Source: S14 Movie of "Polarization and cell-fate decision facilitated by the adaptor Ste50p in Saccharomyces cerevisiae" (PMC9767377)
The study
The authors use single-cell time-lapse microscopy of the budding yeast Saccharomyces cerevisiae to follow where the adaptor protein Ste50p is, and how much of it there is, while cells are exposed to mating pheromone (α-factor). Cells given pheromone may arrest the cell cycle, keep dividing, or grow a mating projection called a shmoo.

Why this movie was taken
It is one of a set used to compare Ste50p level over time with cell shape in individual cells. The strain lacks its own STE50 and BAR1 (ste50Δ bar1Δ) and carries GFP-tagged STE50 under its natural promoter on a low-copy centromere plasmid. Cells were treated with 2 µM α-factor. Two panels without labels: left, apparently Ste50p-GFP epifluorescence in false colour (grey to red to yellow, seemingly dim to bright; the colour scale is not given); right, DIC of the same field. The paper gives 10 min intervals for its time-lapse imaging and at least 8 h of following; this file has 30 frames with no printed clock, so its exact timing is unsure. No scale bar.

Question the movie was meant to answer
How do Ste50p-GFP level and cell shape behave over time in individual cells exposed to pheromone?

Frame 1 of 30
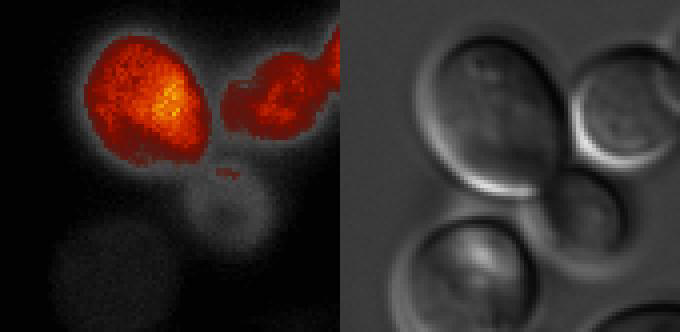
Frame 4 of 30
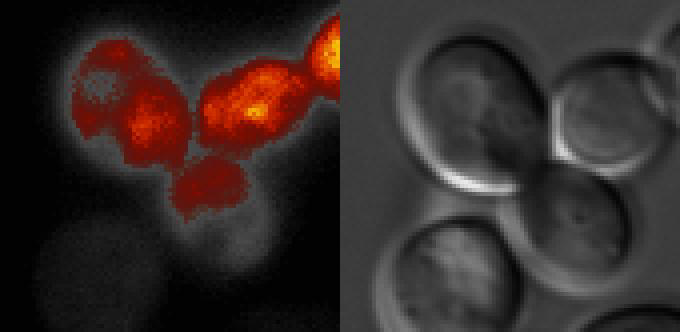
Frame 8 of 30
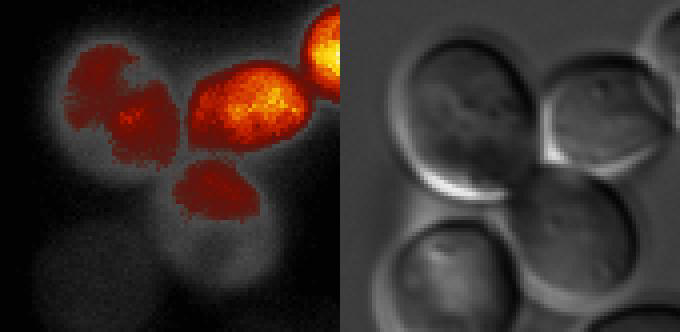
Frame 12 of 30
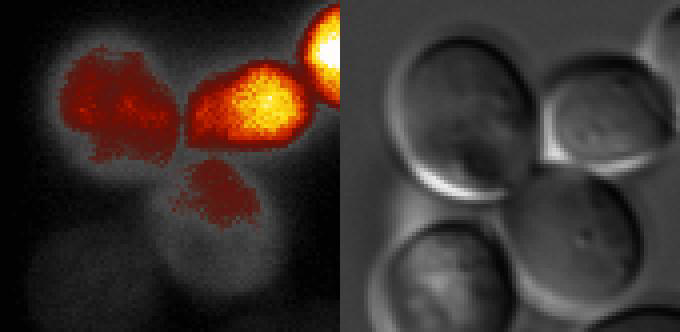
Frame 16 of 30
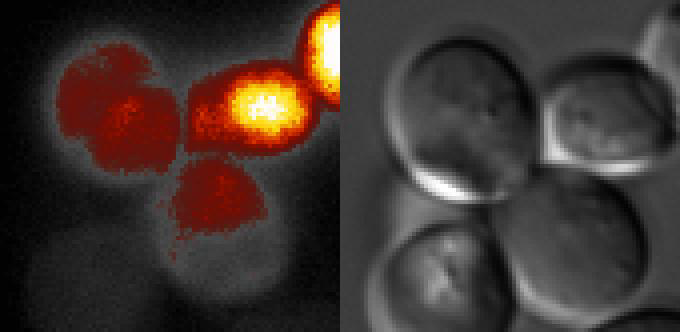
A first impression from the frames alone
Ste50p falls, plateaus and recovers in one cell, roughly opposite to its neighbour. Seen: the ovoid cell loses most of its bright Ste50p signal by frames 7-8, stays low to about frame 16, and returns to about its starting display level by frame 28. The upper neighbour rises to about frame 16 and then fades. The ovoid cell's DIC rim is fairly constant during the fall, and dilution is small because it barely grows. Inference: Ste50p abundance may be reset and restored within one arrested cell, through changed turnover or a slow pulse of synthesis, rather than following one common pheromone response. The alternative is that the two cells sit at different heights, so a slow focus drift could produce opposite trends; late haze makes this stronger for the recovery than for the fall.

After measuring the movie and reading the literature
Mother yeast's protein dips while her bud fills
In this one movie, the cell that seemed to lose and regain its Ste50 protein is a mother with a growing bud, and at first her loss roughly equals the bud's gain; a second mother-bud pair in the same paper did not behave this way, so it is not shown to be general.

The limits first: this is one pair in one movie, single-plane and false-coloured, and the only comparable pair I could measure, in S19, does not repeat it. Tests that would settle the cause (z-stacks, neck marker, reference protein, chase) cannot be run on these files.

The first reader saw an ovoid yeast cell lose and regain Ste50p-GFP while a neighbour did the reverse, and proposed that one arrested cell resets its Ste50p. The fall and recovery are in the pixels. Using the paper's colour bar, the cell's background-corrected mean drops to 0.71 by frame 7, is 0.79 at frame 16 and 0.96-0.98 by frames 26-28. The share of pixels above orange-red, which needs no linear scale, agrees.

The setting was misread. The small cell at the ovoid cell's pole is, by shape and growth, her bud. While the mother hardly grows, the bud expands from 0.29 to 0.79 of her starting volume by frame 8. Bud-dominated growth is normal before division, so dilution cannot be judged from the mother alone. By frame 5 she has lost 0.23 of her signal and the bud has gained 0.24; pooled concentration is 0.80 against 0.79 for pure dilution. The total is 0.95-1.06 at frame 5 across colour scales and outlines.

Some measurements pull away from this. Using the dim cell as background, the total falls to 0.88-0.91 in frames 5-8, which allows a modest loss; using the far background, it exceeds dilution after frame 8. The bud stays dimmer than the mother, and part of its early gain may be focus. In S19 the mother holds steady while her bud grows threefold, the total rises to 1.37, and she falls later without recovery.

From frame 16 mother and daughter brighten together, after the mother's edge seems to close at the neck. A rise in G1 is what the paper reports for separated shmoo-forming cells, but haze and changing focus inflate the late frames, so its size is not known.

The neighbour is no mirror: both rise in frames 8-16 (r = +0.82). It resembles the rise and fall of Fig 4C, mixed with late blur.

The paper files this movie under 'no significant increase' and does not describe the dip; Fig 5K plots a no-shmoo mother falling while her daughter rises.

Verdict: a real change in one cell, probably mostly sharing with a growing bud and then later synthesis. The reset idea is not supported, though not excluded. Nothing here is shown to be general.

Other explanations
1. Faster turnover or a reset pulse of Ste50p (first reader): about 12% as main cause of the fall. For: with the dim-cell background the pair total drops by about 10% in f5-8. Against: no drop with the far background. Turnover balanced by synthesis cannot be excluded; no chase.
2. Focus or light-sheet drift: about 18% as main cause of the fall, much more for the late frames. For: one inclined-sheet plane every 10 min; the bud's rim index jumps from 83 to 105-111 in f24-30 and also varies early (66 to 86 in f1-5, so part of the bud's early gain may be better focus); far background rises 3 to 17; the dark cell 30 to about 50; the neighbour blurs by eye from about f18. Against for M: its rim index rises from 77.5 to 87 in f1-8, not the direction of defocus.
3. Vacuole enlargement: contributes. A dark round area appears in M in f3-6; the 85th percentile still falls 25% by f7.
4. Bleaching: unlikely as main cause, since the neighbour brightens in the same frames and M recovers.
5. The neighbour's course resembles the shmoo-type rise and fall of Fig 4C (peak about 170-290 min; here f16, about 160 min if 10 min per frame), confounded with defocus. Its shape was not followed as a shmoo because it is cut by the frame edge.

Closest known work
Nearest opened: PMC9767377 (source): same protein and cells; Fig 5K has a mother falling as her daughter rises, and the text reports a Ste50p rise at G1. Left as new: only the mother+bud accounting and the dip with recovery, in one pair.
PMC10371227 (opened at passages): buds dominate growth in S/G2/M and the mother's growth resumes after cytokinesis. Same geometry, different question, no pheromone or Ste50p.
PMC6386581 (abstract opening only): oversized yeast dilute their cytoplasm; related idea, different cause.
PMC6218100 (abstract opening only): models in which growth dilutes Whi5; same principle, different protein.
PMC9917509 (abstract opening only): mother-confined Whi3 mnemon after pheromone; different mechanism.

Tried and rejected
'Neighbours are anticorrelated': rejected, sign flips in f8-16. 'M's fall is loss of focus': not favoured, its rim index rises, but heights were never measured. Vacuole-only: rejected, 85th percentile falls too. S19 as a repeat: failed; its green display is near-saturated in an adjacent cell, so haze limits that test. The automatic ellipse for the neighbour failed, so a brightest-pixel index was used. A DIC-gradient number for the neighbour rose to f16 and dropped to 55 by f18 without a steady decline, giving only weak support to the blur seen by eye. Background choice changes the pair total by 10-20% in f5-8 and more later, so late totals, including the near-doubling by f28, are not trusted as amounts. The ratio of slopes of the total was dropped because the early slope is near zero.

